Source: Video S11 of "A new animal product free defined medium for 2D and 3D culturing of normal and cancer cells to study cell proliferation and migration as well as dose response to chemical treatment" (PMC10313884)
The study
The authors present a serum-free culture medium containing only human proteins and try it with several normal and cancer cell lines in growth, drug response and migration assays.

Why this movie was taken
Spheroids of human breast cancer JIMT-1 cells, without fibroblasts or drug, were seeded on a single layer of parallel electrospun polycaprolactone (PCL) fibres, meant to mimic aligned collagen. After 24 h on the fibres and about 2 h of equilibration, they were filmed at 37 °C. Single greyscale phase contrast view (HoloMonitor M3, 10x objective), with no fluorescent marker. Images every 10 min for a stated 72 h; the file has only about 294 distinct frames, so the time per frame is uncertain. No clock or scale bar.

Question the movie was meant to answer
How do cells of a spheroid placed on parallel fibres behave over time, and does any movement relate to the fibres?

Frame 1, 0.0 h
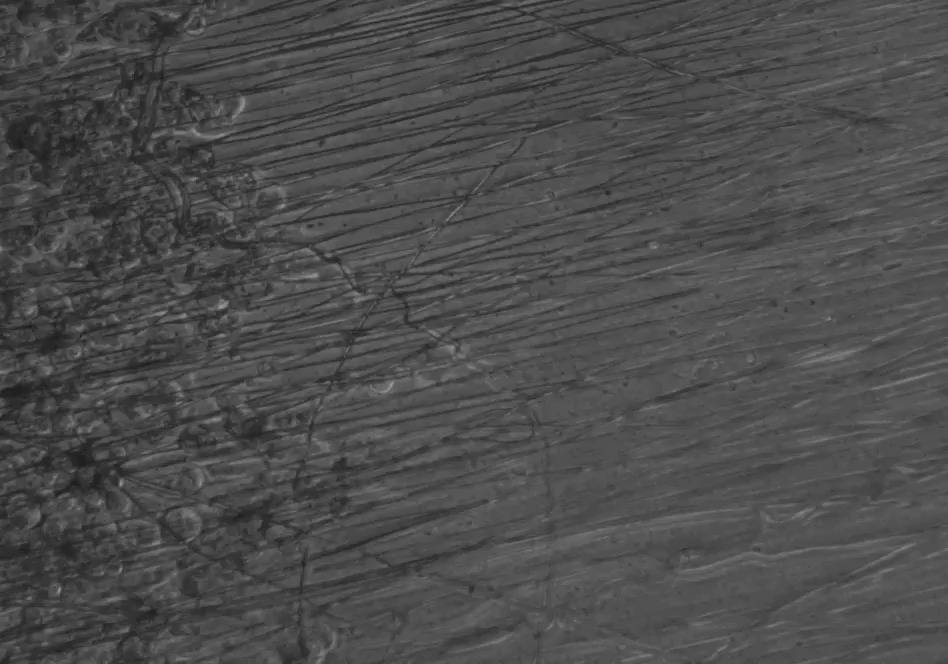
The system is a colony of human tumour cells, probably JIMT-1 breast cancer cells from a spheroid, meeting a sheet of aligned PCL fibres that stands in for the bundled collagen around tumours. In a spheroid, cadherin junctions hold neighbours together. Leaving it requires cells to grip the substrate, extend actin-driven protrusions, and either loosen those junctions or pull neighbours along. In other systems, aligned fibres bias this process through contact guidance: adhesions and actin bundles mature best along a fibre, so cells elongate and travel on its axis. PCL has no integrin ligands of its own, so grip probably depends on adsorbed medium proteins or matrix the cells secrete. The movie tests whether cells leave, singly or as a sheet, and whether the fibres steer them.

After 24 h of attachment, the cells form a crowded mass with an irregular margin, its individual cells discernible among the fibres rather than packed into a smooth ball, so the spheroid has probably already begun to spread. Several margin cells are still rounded, which could mean weak adhesion, mitosis or poor health. Beyond them the fibres are almost bare, apart from a few small rounded bodies near stray crossing fibres. One frame cannot show movement, and no clear fibre-aligned stream of cells has formed yet.

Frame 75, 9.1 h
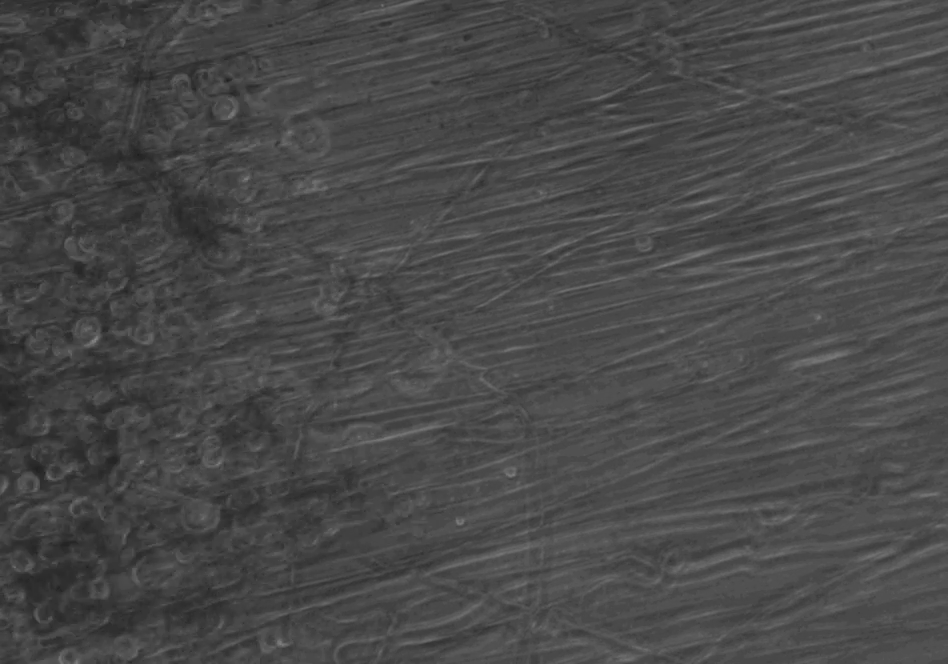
The colony sheds its first single cells along the fibres while the main margin hardly advances. Slender processes reach out parallel to the fibres from the upper margin by about 3 h. From 4.3 h a short file of rounded cells leaves that margin and runs to a distant stray crossing fibre by about 5.5 h, covering roughly eight cell widths per hour and keeping to the fibre axis. One follower trails a thin tail, which suggests it pulls on the fibres, although gliding of weakly attached cells along the grooves is not excluded. The run ends at the crossing fibre, where the cells stay. A small cell that sat just ahead of the margin from 1.5 to about 4 h fades before this, so it is probably a separate event.

Elsewhere rounded cells keep changing place and shape between neighbours, so cohesion probably still outweighs traction for most of the colony. The softer fibre outlines after the start reflect a focus shift, not remodelling.

One large cell in the lower part of the colony stays round and nearly in place for all nine hours, too long for an ordinary mitosis, so weak spreading or poor health fits it better.

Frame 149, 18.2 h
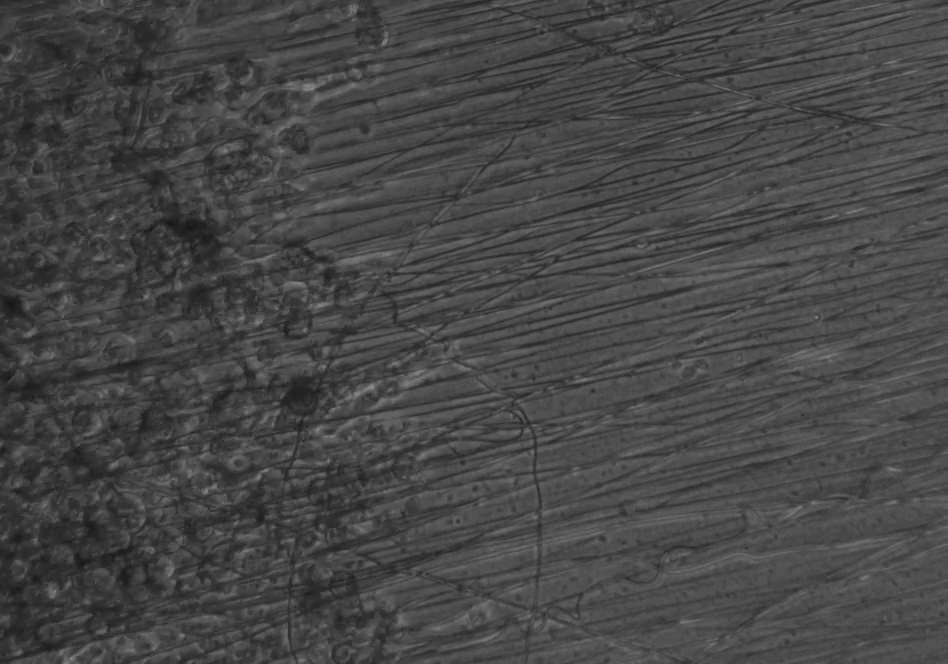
The colony now holds short multicellular strands along the fibres, the first good sign of contact guidance in its own margin. As soon as focus returns to the fibre layer at 14.4 h, the upper margin already carries long thin processes parallel to the fibres, and between about 17 and 18.2 h cells there lie in a narrow chain on the same line. A second chain, its cells linked by stretched processes, runs from mid-margin to a nearby stray crossing fibre. A few cells already lay on the fibres there in the first hours, so focus hides when they became a chain.

Cells staying in contact suggests that leaders pull followers through retained junctions. In other carcinoma cells, single cells follow aligned tracks strongly and cell-cell contacts dampen that response (PMC5394287), so slow strands beside the earlier fast single cells would fit. Passive spreading of a crowded mass into the grooves is also possible.

The earlier "still margin" may partly reflect focus above flat cells on the fibres. The cells that ran to the distant crossing fibre have stayed close to it, so their fast travel did not continue. The long-rounded cell shrinks and is lost from view after about 12 h, so its fate is unclear.

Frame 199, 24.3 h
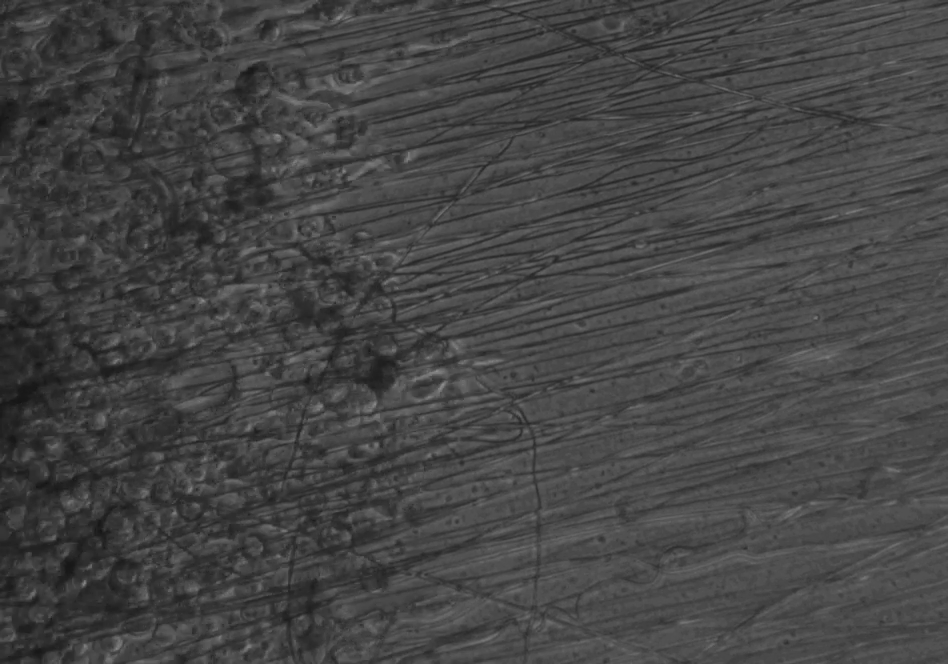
The colony is now moving outward along the fibres as a multicellular group, while the tip of its mid-margin strand sheds migrating cells. A pulse of outward movement passes through the colony around 18.6 h. Between 20.4 and 22 h slender cells stretch at the strand's tip, let go and run ahead along the fibre axis by about ten cell widths. Their spindle shape while travelling points to traction along the fibres, not drift of loose round cells.

Losing leaders helps explain why the strand's tip gains little. A dark clump at its base, probably piled-up or dying cells, travels along the fibre axis by three to four cell widths, probably carried by the cells beneath. By 24.3 h enlarged cells crowd near the stray crossing fibre, with thin extensions beyond it, so followers are catching up through their own traction or crowding pressure.

Farther back, another dark clump compacts, then breaks up after 22.2 h, so cells still rearrange inside the colony. Smooth round clearings there, one from about 19 h, could be gaps or fluid-filled cavities. The cells at the distant crossing fibre barely move. Most of the colony thus spreads collectively while a few single cells leave.

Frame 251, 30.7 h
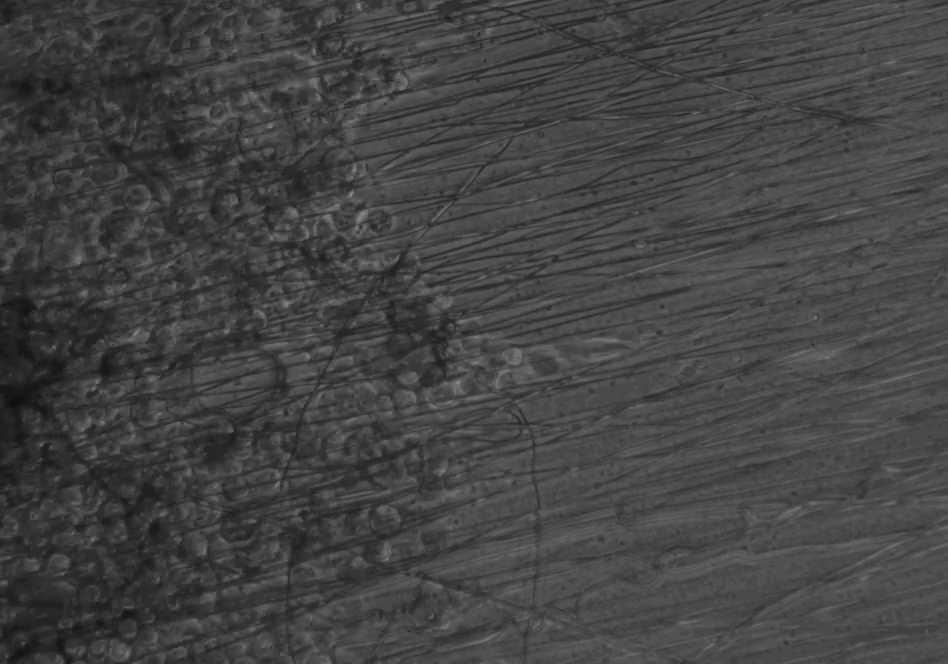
The mid-margin tongue first loses cells to the open fibres, then elongates along them. At about 25 h one cell leaves the tip, rounds up and travels along the fibre axis at roughly twelve cell widths per hour to the far side of the view, where it stops by 26.8 h. A second leaves near 26.7 h on a similar line. Both keep to the fibre direction, so the fibres steer even rounded cells. Amoeboid migration, which in other cancer cells combines rounding, low adhesion and high contractility (PMC13286362), would fit; gliding in the grooves is the alternative.

After about 27.5 h the tongue keeps its leaders, and the tip advances roughly four cell widths by 30.7 h, ending in slender, fibre-parallel cells. Probably adhesions there now hold well enough for protrusion and contraction to pull along one axis. The dark clump advances much less, so the front outpaces it. Elsewhere the margin creeps outward more bluntly, and the upper chain's thin extensions give way to rounded cells, so guided protrusion is local and reversible.

Inside the colony, the smooth-rimmed clearing widens modestly and slides back and forth along the fibres by up to about two cell widths, both rims together. Neighbouring cells probably tug the cohesive tissue elastically.

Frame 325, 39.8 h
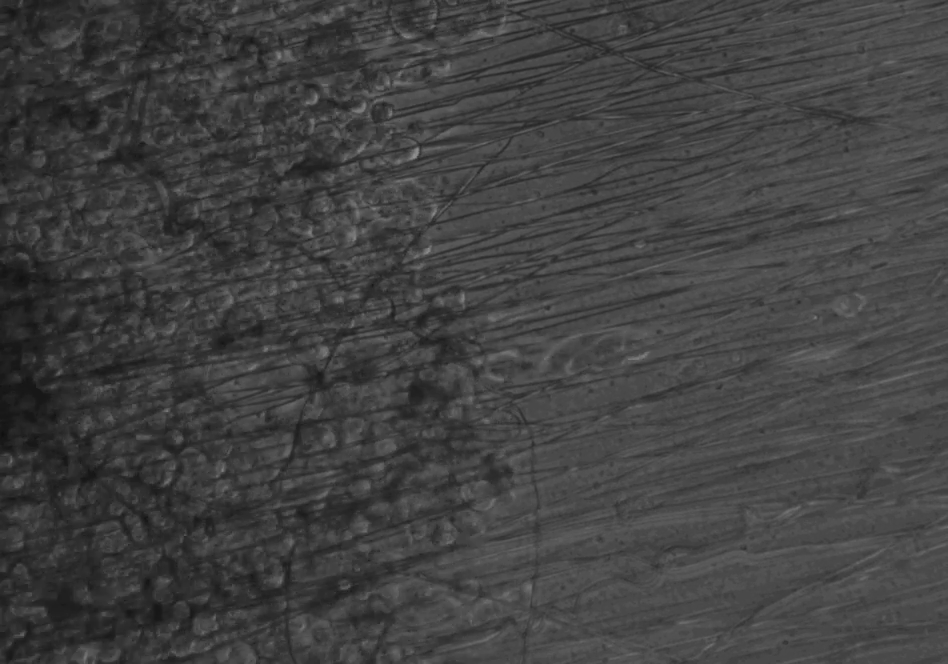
The colony has shifted from one leading tongue to a broader collective advance. Cells above and below the tongue push the margin out by about two cell widths, and cells now crowd over the nearby crossing fibre. After a near standstill around 32 h, the whole colony surges outward along the fibres between about 35 and 39 h, moving at roughly twice its usual pace, so cells far behind the edge move with it. Fibre-guided traction, proliferation and crowding could each contribute.

The tongue makes no lasting gain because it loses its leader. Its cells look rounder around 35.3 h, stretch farther along the fibres by 38.3 h, and then at about 38.9 h the slender tip cell disappears just as a rounded cell appears several cell widths ahead on the same axis. This is most likely the tip cell letting go and rounding up; by 39.8 h it lies several widths farther out. The cells left behind sit near their 30.7 h reach, so adhesion to neighbours at the tip is probably weak.

Inside the colony, the round clearing widens until about 36.7 h, then loses its smooth rim and flattens along the fibres by 39.8 h. Its rear rim moves outward during the surge, so cells are probably closing it from behind, although a fluid cavity draining would look similar.

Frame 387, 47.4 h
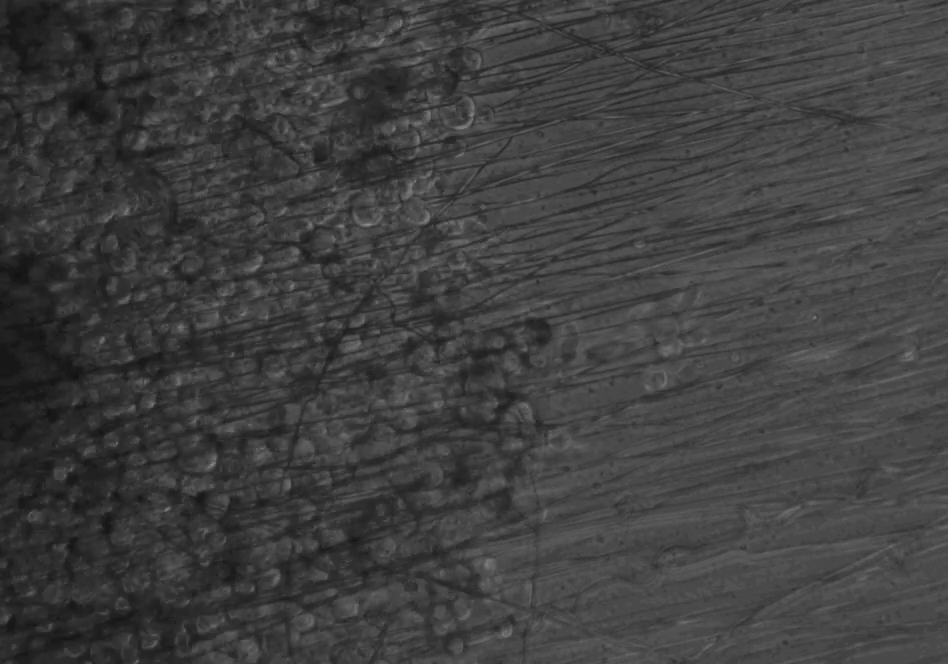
The colony keeps spreading as a cohesive group while its tongue exchanges cells with the open fibres. Along much of the margin, cells gain about two cell widths, and a dark clump inside the upper colony moves outward by a similar distance. Movement behind the edge argues against leading cells alone stretching forward, although traction, crowding and proliferation remain hard to separate.

The detached rounded cell, or tight pair, ahead of the tongue turns round after about 40.5 h and comes back along the fibres while tongue cells spread out towards it. They meet by 42.0 h. Outward and return travel on one axis is hard to explain by steady drift, so active movement fits better; the tongue's own junctions have probably loosened. Slender cells lie along the fibres at about 43–43.6 h, but rounded cells then form a shorter, wider cluster, leaving only a modest net gain.

Shedding continues. At about 45 h another cell leaves the tongue and stops several cell widths ahead, and a cell from the margin below travels some fifteen widths along the fibres by 47.4 h. Fibres thus set the axis of travel without fixing its direction or keeping it going.

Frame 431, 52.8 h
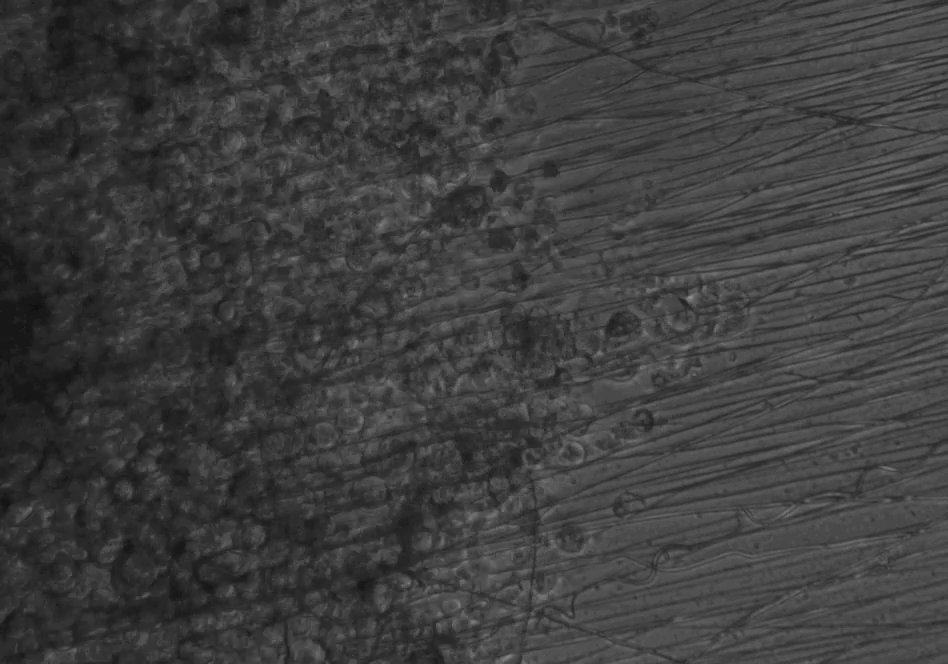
The colony now enters a faster phase, with its broad front catching up with the tongue. A surge of outward movement along the fibres runs through the whole colony, strongest near 48 h, and by 52.8 h the margin beside the tongue has gained about four cell widths, and more just above it. Before this it gained about one cell width every five hours. Crawling by many cells, crowding and growth could all feed this.

The tongue itself gains less. When focus returns to the fibre layer at 49.1 h, a slender cell lies several widths ahead of it, tied back by a long thin process, and over the next two hours it slides back along the fibres into the tongue. Its tether probably pulls on it, so cohesion can recover a leader. By 52.0 h the tip is mostly rounded cells. Behind them a dark clump moves outward by three to four cell widths, mostly after 49.3 h, so followers crawl or are pushed. A smooth-rimmed round body forms inside the tongue from about 51.8 h, perhaps a cavity or a swollen cell.

Below the tongue, a second short chain lengthens parallel to the fibres between 50.1 and 52.0 h, so guidance is not peculiar to one site.

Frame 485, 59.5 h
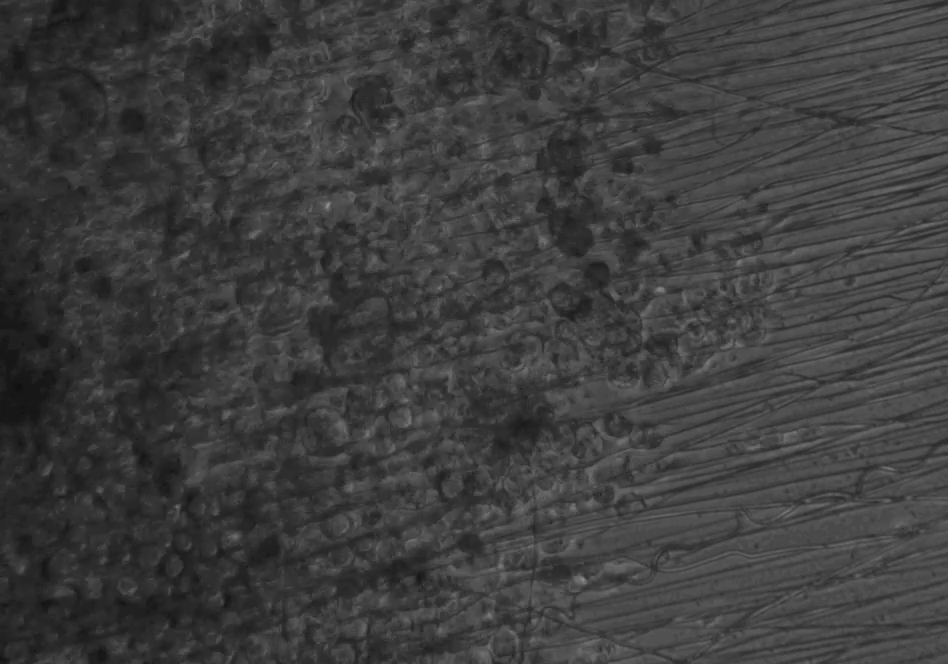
The colony front is racing ahead while its rear slows, so the cell mass is stretching out along the fibres. The margin away from the tongue gains about four cell widths, and tissue near the edge moves several times faster than tissue deep behind, which almost stops. Traction by the front cells, not only pressure from the rear, probably drives this phase.

A smooth round body inside the upper colony, plain from about 53.4 h, travels about three cell widths toward the margin, roughly along the fibres, before its rim crumples and darkens by 59.5 h. It could be a fluid-filled cavity or a swollen cell; either way, it reports flow of the tissue around it. Dark clumps at the upper margin advance about three cell widths, and cells fill much of the gap beside the main tongue. The tongue's own tip gains only about one width and its dark clump stalls after about 55 h, so the broad front is catching up.

Below it, slender cells run far out along the fibres by 58.4 h and a thin line of them is still there at 59.5 h. Lower still, a rounded cell leaves the margin at about 56 h and travels several widths along the fibres within an hour. Guidance is real, then, but most runs are short.

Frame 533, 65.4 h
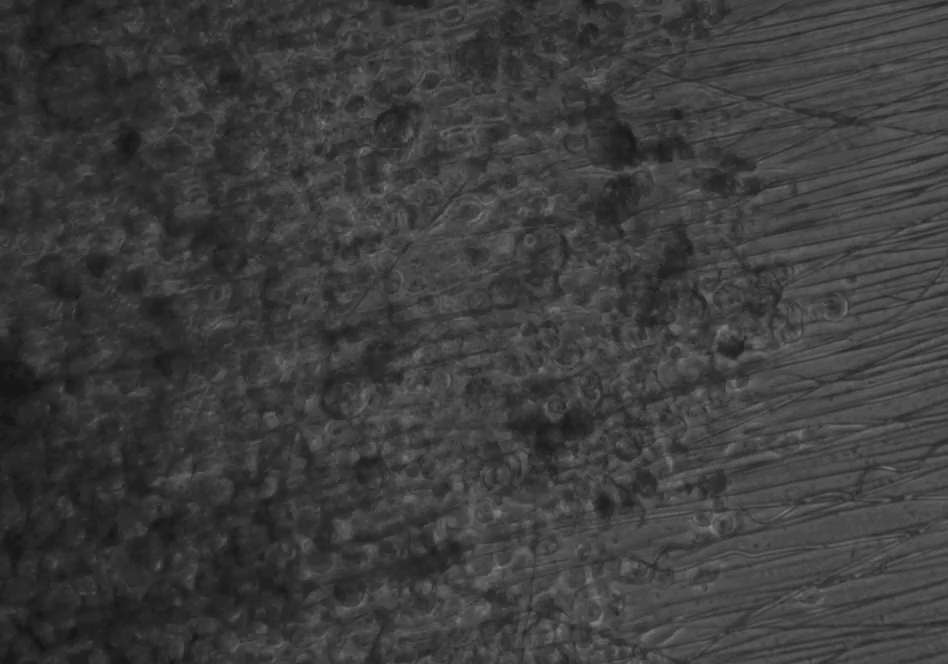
The colony is still spreading collectively, but its inner movement now looks elastic, with pulls back as well as steps forward. One dark clump at the upper margin compacts and retreats about one cell width between 60.5 and 62.4 h, then loosens and advances about three along the fibres by 65.4 h; its neighbour above gains about two overall. Actomyosin contraction through intact junctions, followed by renewed traction, would fit, although a clump rolling on the cells below could too.

Cells fill the gaps beside the main tongue, whose tip remains mostly rounded and gains little; one round cell sits ahead by 65.4 h. The broad front is therefore still absorbing the tongue, and the clump at its lower flank creeps forward about one cell width.

The round body inside the upper colony, if it is the same one, regains a smooth rim by 62.4 h, so its earlier crumpling was not final collapse. It moves outward until about 63.4 h, then slips back slightly, so tissue flow is not steadily outward everywhere.

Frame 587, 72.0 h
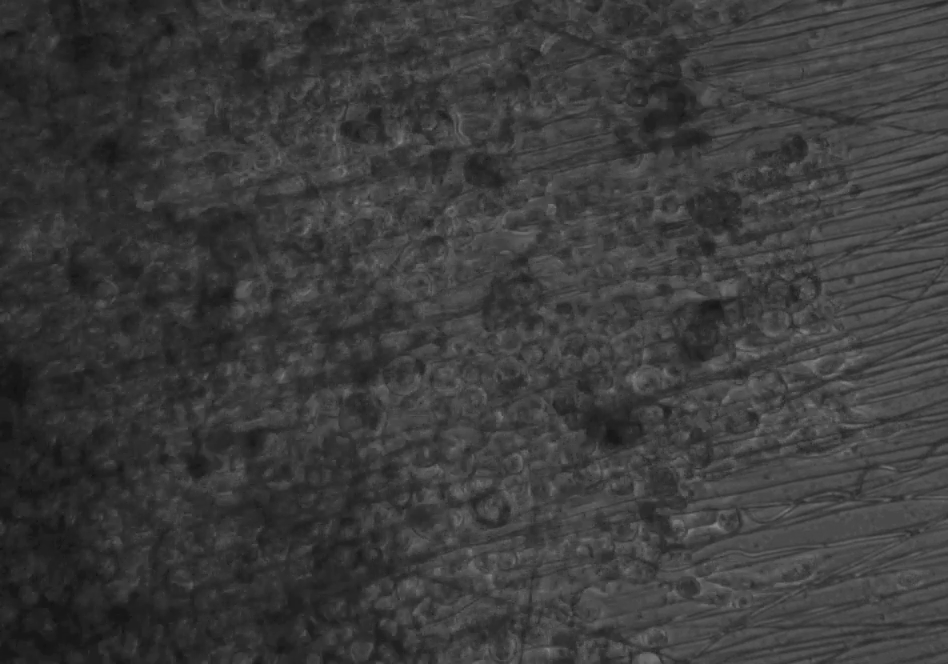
The colony ends the recording as a broad cohesive front, with most of the upper margin now level with the tongue. Cells above the tongue gain about two cell widths, while its rounded tip gains at most one. The tongue was therefore a local head start, not the beginning of sustained streaming.

Movement again extends behind the edge but comes in steps. The colony halts and slips slightly backward around 66 h, then moves outward again, fastest near 70.6 h. Overall, one upper clump travels about four cell widths along the fibres and the tongue's lower clump about two. Dark-rimmed round bodies appear inside the colony and lose their outlines within an hour or two, so they may be transient cavities or swollen cells.

One cell on the fibres beyond the lower margin rounds up at about 69.1 h, splits into two by 69.9 h, and its daughters begin to spread within about an hour. Proliferation is therefore under way on the fibres, although one division does not show how much it feeds the front. Slender, fibre-parallel cells again edge the front below the tongue. Over 72 h, the fibres set the axis of cell shape and travel, mainly within collective spreading; without randomly oriented fibres for comparison, how much they drive it remains open.

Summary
Tumour cells, probably JIMT-1 cells from a spheroid, spread over aligned PCL fibres by balancing grip and traction against cell-cell cohesion. They leave in two ways. Most advance as a cohesive front; a few repeatedly detach and run ahead along the fibres (4.3–5.5, 20.4–22, 25–28, 38.9 and 45–47 h). Some of these stop far out, and others return to the colony (40.5–42 and 49–51 h). A mid-margin tongue leads from 24.3 h but keeps losing or pulling back its leaders. The rest of the margin gains only about one cell width every five hours from 18 to 47 h, then about three times faster until 65 h, and slows again. Movement inside the colony comes in surges (18.6, 37 and 48 h) with pauses, and slips slightly backward near 66 h. From about 54 h the rear nearly stops while the front runs on, so the mass stretches. By 72 h the front has drawn level with the tongue across much of the upper margin, about twenty cell widths beyond its start. Crawling, crowding and proliferation probably all contribute; one division is clear (69.1–69.9 h).

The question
The movie answers this fairly well for behaviour and partly for cause. Cells leave mainly as a cohesive, multilayered-looking front (compare 0, 24.3, 39.8, 59.5 and 72.0 h), with single-cell escape as a lesser, repeated mode. The link to the fibres is strong as to axis. Detached cells faced open space in many directions, yet the three best-traced runs, several to more than ten cell widths long, stayed within about two degrees of the fibres; slender cells, chains and clumps share that axis. Whether the rounded runners crawl or glide in the grooves is not settled, although spindle shapes, trailing tails and returns favour crawling. For the colony front the link is weaker, because its edge faces free space roughly along the fibres. In other breast cancer lines, hybrid and mesenchymal cells align on such fibres while epithelial ones respond little (PMC11699613), and cell-cell contacts dampen guidance (PMC5394287). Without random fibres or a margin facing across the fibres, directional bias cannot be measured.

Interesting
1. Leaders stretch along fibres, let go, round up and run or come back, while the broad front keeps going. Adhesion may be too weak to hold them: in a related PCL co-culture from another study, fibronectin surrounded fibroblasts but not JIMT-1 clusters (PMC7988018). I am confident of the detachments, and unsure of the motor. Test: image paxillin, myosin and actin live, with and without collagen-coated fibres and a ROCK inhibitor.

2. Smooth-rimmed round bodies persist, slide with the tissue, collapse or re-form (clearing, 19–39.8 h; body, 53.4–65.4 h). They could be fluid-filled cavities, swollen cells or gaps. The authors' film of JIMT-1 spheroids without fibres (Video S5) shows ring-like bodies with optically thin centres, so fibres may not be needed to form such bodies. I am confident they exist, but not of their identity. Test: confocal imaging with membrane, polarity and death markers plus a fluid-phase dye.

3. The front speeds up after about 47 h as the rear darkens and later stalls. Cells may pile up behind and growth pressure may feed the front, although the whole field also dims, which explains part of the darkening, and the fast edge beside a still rear points to front traction. My confidence is high for the speed change and low for its cause. Test: three-dimensional imaging of nuclei, EdU labelling, and spreading with proliferation or myosin blocked.

